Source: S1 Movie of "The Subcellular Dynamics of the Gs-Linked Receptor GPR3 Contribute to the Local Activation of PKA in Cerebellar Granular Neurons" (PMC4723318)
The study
The authors examine where GPR3, a Gs-linked receptor that activates adenylate cyclase without an added ligand, is located in neurons. They also test how it relates to local PKA activity, using tagged GPR3, a PKA FRET sensor and cytoskeletal or motor inhibitors.

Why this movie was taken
It is part of the description of GPR3 behaviour over time in living neurons. It shows a single cerebellar granular neuron, isolated from postnatal day 7 rat or mouse pups (which one is not stated for this movie), transfected with HaloTag-fused GPR3 (GPR3-HT). The grey signal is GPR3-HT, labelled in this experiment with the fluorescent TMR HaloTag ligand; brighter means more tagged receptor. It is one widefield fluorescence panel, a narrow strip along a neurite, at 37°C. No inhibitor is mentioned in the caption. The printed counter gives minutes and runs from 00:00 to 00:45 over 16 frames, about 3 min apart. A scale bar is drawn at upper right; its length is not stated.

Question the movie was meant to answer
How is tagged GPR3 distributed along the neurite, and does that distribution change over time, and if so, how?

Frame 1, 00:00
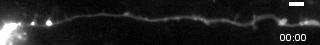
A cerebellar granule neuron makes GPR3 in its cell body and has to distribute it along a neurite far longer than the soma is wide. GPR3 is a seven-pass receptor that keeps Gs, and so adenylate cyclase, active without added ligand, so its position could decide where cAMP and PKA activity rise. Presence alone may not be enough: in HEK293 cells GPR3 raised cAMP from the cell surface and appeared silent in endosomes (PMC3694969), though neurons may differ. Membrane proteins like this normally pass through the ER and Golgi, then travel in vesicles that kinesins carry outward along microtubules and dynein carries back; they can also diffuse within the plasma membrane. The movie asks which distribution the tagged receptor adopts, and whether it shifts over 45 minutes.

At the start, GPR3-HT is most concentrated in what is probably the soma, bright enough to saturate and hide its internal compartments. Two compact accumulations sit in the proximal neurite just outside it, the farther one larger and brighter. They are probably vesicles, endosomes or clusters of these, though a local membrane swelling could look similar in widefield. Beyond them the receptor forms a dim, continuous line, consistent with a pool in the surface membrane or in unresolved small carriers, and it brightens again at distal swellings. One frame cannot show whether any of these accumulations is moving, or in which direction.

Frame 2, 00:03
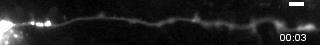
GPR3-HT has been redistributed within the proximal neurite: where two compact accumulations sat outside the soma, there are now three, with a new bright one between the originals. The outer two are in nearly the same places, if they are the same structures, so receptor has collected or arrived between them. A carrier could have come from the soma and passed the first accumulation, or part of the large farther one could have split off and moved back. Three minutes is long compared with motor-driven vesicle transport, so one step cannot show the direction. Either way, it favours mobile vesicles or endosomes over fixed membrane swellings, at least for the new one.

Farther out, the dim receptor line persists and the distal swellings remain enriched, with no clear net delivery. Small side bumps along the shaft are in different places, perhaps short-lived filopodia or membrane ruffles. Spots beside the soma look sharper, but a focus change could explain that.

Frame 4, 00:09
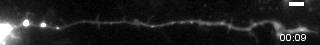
The proximal GPR3-HT cluster is pulling apart in both directions, which strengthens the case for mobile membrane carriers over fixed swellings. By 00:06 the accumulation nearest the soma had grown, and by 00:09 it lay closer to the soma. The two beyond it drew together and now appear as one compact body. A small punctum that appeared ahead of them at 00:06 has since crept outward. Fusion, fission or crowding of endosomes could explain this, with dynein and kinesin probably pulling on different members. Net displacement is only a fraction of the scale bar per step, slow for continuous motor runs, so the carriers are probably pausing or reversing, though three-minute sampling could also hide fast trips.

Along the shaft the receptor line now resolves into faint beads and fine side protrusions, partly because focus is sharper. The most distal swelling has dimmed and spread, giving no evidence yet of net delivery there.

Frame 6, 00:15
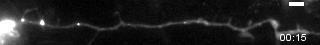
One GPR3-HT carrier is now travelling persistently outward. The small leading punctum advances at both steps, by a little under one scale bar and then about half of one, staying compact and bright. That favours a discrete vesicle or endosome under net kinesin drive, probably with pauses, over diffusion in the surface membrane. The larger body behind it barely moves, so these carriers are not all being swept along together; it may be tethered or caught between opposing motors.

The accumulation nearest the soma broadens at 00:12, then by 00:15 only a small punctum remains, slightly closer to the cell body. Most of its receptor has probably left, perhaps back into the soma, whose glare would hide its arrival, or dispersed into nearby membrane.

The shaft bends, and thin or veil-like side protrusions form and change shape within minutes. GPR3-HT outlines them, which supports a surface pool in membrane probably remodelled by actin. The distal bend stays enriched without clear net gain.

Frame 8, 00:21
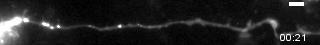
GPR3-HT is now being passed outward by several carriers. The leading punctum covers nearly two scale bars by 00:18, then a little under one by 00:21, always outward and still compact. This faster, uneven progress strengthens the case for kinesin-driven runs broken by pauses. The larger body behind it, nearly stationary until 00:18, has by 00:21 become a chain of puncta, the foremost about one scale bar ahead. It therefore looks like a group of vesicles or endosomes that can separate, or a larger endosome undergoing fission, rather than a permanently anchored organelle.

Next to the soma, the small punctum, which sits at the base of a thin side branch, regains receptor by 00:18, so the earlier loss was temporary. Bright material in the cell body draws back, then pushes into the neurite base by 00:21. Fainter puncta elsewhere in the cell body stay in place meanwhile, so a receptor-rich compartment, probably Golgi or endosomes, is moving within the soma rather than the soma itself shifting. The cell body may be resupplying the neurite.

The distal bend still shows no clear gain; the leading carrier remains far from it. Along the shaft, side protrusions shrink or vanish.

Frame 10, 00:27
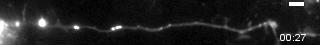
The neuron is now sending GPR3-HT outward in successive carriers. By 00:24 two compact puncta, probably from the front of the chain, lie two or more scale bars farther along, while the leader stalls. By 00:27 they appear to have caught up with it, forming an elongated cluster. Such uneven, directed progress fits kinesin-driven runs ending in pauses, perhaps where carriers queue or fuse. The larger body probably follows, moving outward by about two scale bars overall, which suggests that it was only temporarily held.

Behind them, a large, round accumulation appears by 00:27 where only a small punctum lay at 00:24. Meanwhile the bright material at the neurite base withdraws and breaks into puncta, and the saturated area in the cell body shrinks to about a quarter. Fainter puncta in the soma barely move, so the soma itself has not pulled back; part of this pool has probably been exported, and part may have moved deeper into the soma, out of view. Backward movement of the larger body is another possible source of the new accumulation.

The distal bend shows no gain; its fine protrusions keep remodelling, and none of the bright carriers has reached it.

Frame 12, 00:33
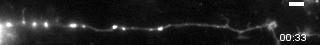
The neuron is now spreading GPR3-HT outward as a train of separate carriers. The leading cluster splits by 00:30: its front member runs nearly two scale bars, then slightly under one by 00:33, while the rear member advances less and stalls. The apparent merger at 00:27 was therefore a temporary queue, not lasting fusion. Another bright punctum then closes in behind the stalled one, probably the former larger body after a run of over two scale bars. This is fast enough to make identities uncertain, but it fits kinesin-driven runs with independent pauses.

The large proximal accumulation breaks into several elongated bodies by 00:30 and spaced puncta by 00:33, so it was probably clustered endosomes or one undergoing fission. Some members advance; others stay near the soma, where a new spot at the neurite base could be fresh supply or a returning carrier.

The distal swelling becomes ring-like, perhaps through membrane remodelling or a focus change, without clear receptor gain. The leader is still about seven scale bars away.

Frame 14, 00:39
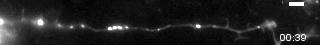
The neuron keeps sending GPR3-HT outward, but the carriers bunch up and part company along the way. The leader runs about two scale bars by 00:36, then only about half of one by 00:39, leaving it roughly five from the distal swelling. A small punctum stays near its old position, perhaps shed from it or a separate slow carrier. Behind it, an elongated carrier has probably run over two scale bars to join the stalled pair, and the group spreads into a row of at least four puncta. The row barely advances, suggesting a shared pause site rather than fusion.

Nearer the soma, two bodies converge by 00:36 and appear as one large accumulation by 00:39, through fusion or unresolved crowding. Two small puncta farther out shift slightly back toward the soma, so dynein may also be contributing, though bending of the neurite could explain so little movement.

A small punctum sharpens beside the distal swelling, too far ahead to be the leader. It could be a dimmer earlier carrier or local material; the swelling itself shows no clear gain.

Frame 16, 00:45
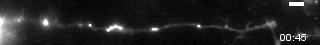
The neuron ends the movie with GPR3-HT strung out along the neurite in carriers that are now mostly pausing. The leader stays put and loses nearly half its signal, still nearly five scale bars short of the distal swelling, perhaps because receptor-bearing membrane has left it or it has shifted in focus. By 00:42 the front member of the row behind it has probably run about two scale bars to the slow punctum. A separate spot, possibly shed by the leader, lies ahead of that pair, then is gone by 00:45 as the pair brightens. This suggests a dynein-driven return, though identities are uncertain at this sampling.

Nearer the soma, the large accumulation becomes lobed, then compacts slightly farther out, favouring clustered endosomes over one fused organelle. The small puncta ahead of it that had slipped back resume outward steps of up to half a scale bar. A new punctum at the neurite base could be fresh supply or shed material.

The punctum beside the distal swelling leaves its place by 00:42, when a similar one lies about one and a half scale bars nearer the soma; by 00:45 the likeliest match sits half a bar farther back, at the base of a side protrusion. This is probably retrograde traffic. The swelling dims slightly. Over 45 minutes, redistribution of the bright carriers is therefore net outward, intermittent and carrier by carrier, without visible delivery to the distal swelling. PKA activity was not measured here.

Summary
GPR3 is a constitutively active Gs-linked receptor, so where a neuron places it, and whether it reaches the surface there, could set where cAMP and PKA activity rise. In HEK293 cells it signalled from the surface and not from endosomes (PMC3694969). At 00:00, this granule neuron holds most GPR3-HT in or near the soma, with two bright accumulations in the proximal neurite and a dim line beyond, probably partly surface membrane. The accumulations regroup until 00:09, when a small punctum begins creeping outward. It runs ahead by 00:21 as the larger body behind it separates into a chain. From 00:24 to 00:33 further carriers follow, queue and part again, a new proximal accumulation (00:27) breaks into puncta, and the bright pool in the visible soma shrinks. By 00:45 bright carriers are strung along more than half of the visible neurite, mostly pausing. The leader, if tracked correctly, has covered roughly nine scale bars since 00:09. Runs broken by pauses fit endosomes or vesicles carried by kinesin, with dynein probably producing the reversals, but neither motor was tested here.

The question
GPR3-HT is distributed as a dim continuous pool plus bright, discrete accumulations, and this distribution changes. Receptor clusters confined near the soma at 00:00 and 00:09 extend outward at 00:21, 00:33 and 00:45, moving carrier by carrier with pauses, splitting, regrouping and occasional apparent reversals. Receptor signal in the second quarter of the visible neurite rises nearly threefold, stays about level in the third, and falls by roughly a third in the last. That distal fall could be bleaching, focus or retrieval; one small punctum near the distal swelling probably moves back toward the soma after 00:39. The movie answers clearly that the distribution changes and that the net shift of clusters is outward. It answers only partly how: three-minute sampling leaves identities and fusion uncertain, and motors, compartments and surface exposure are unmarked. No bright carrier is seen reaching the distal swelling, which shows no gain and dims slightly at the end. One neurite cannot show how typical this is, and PKA was not measured.

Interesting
1. Carriers repeatedly gather at similar places: just outside the soma in every frame, along a mid-neurite stretch from 00:21 to the end, and farther out from 00:30. These could be pause sites set by organelles, opposing motors or microtubule ends, where synaptic vesicle precursors pause in C. elegans axons (PMC7873188). Confidence is moderate, because the neurite bends. Imaging every second with labelled microtubules, mitochondria and Rab proteins would test this.

2. Large accumulations split into several puncta (00:21, 00:27 to 00:33), suggesting clustered endosomes or fission before dispatch. Confidence is high for separation, low for mechanism. Super-resolution imaging with Rab5, Rab7 and Rab11 markers, and dynamin or motor inhibition, could separate these.

3. Fine side protrusions are plentiful along the middle of the neurite around 00:09 and absent there from 00:30 to 00:39, while a few near the distal end and one beside the soma persist. The distal swelling changes shape and becomes ring-like by 00:33. Local cAMP might influence actin, but ordinary remodelling, focus or light stress could explain both. Confidence in a link to GPR3 is low. Compare protrusion rates in GPR3-HT cells and cells expressing a membrane marker alone, with an actin label and a PKA sensor.

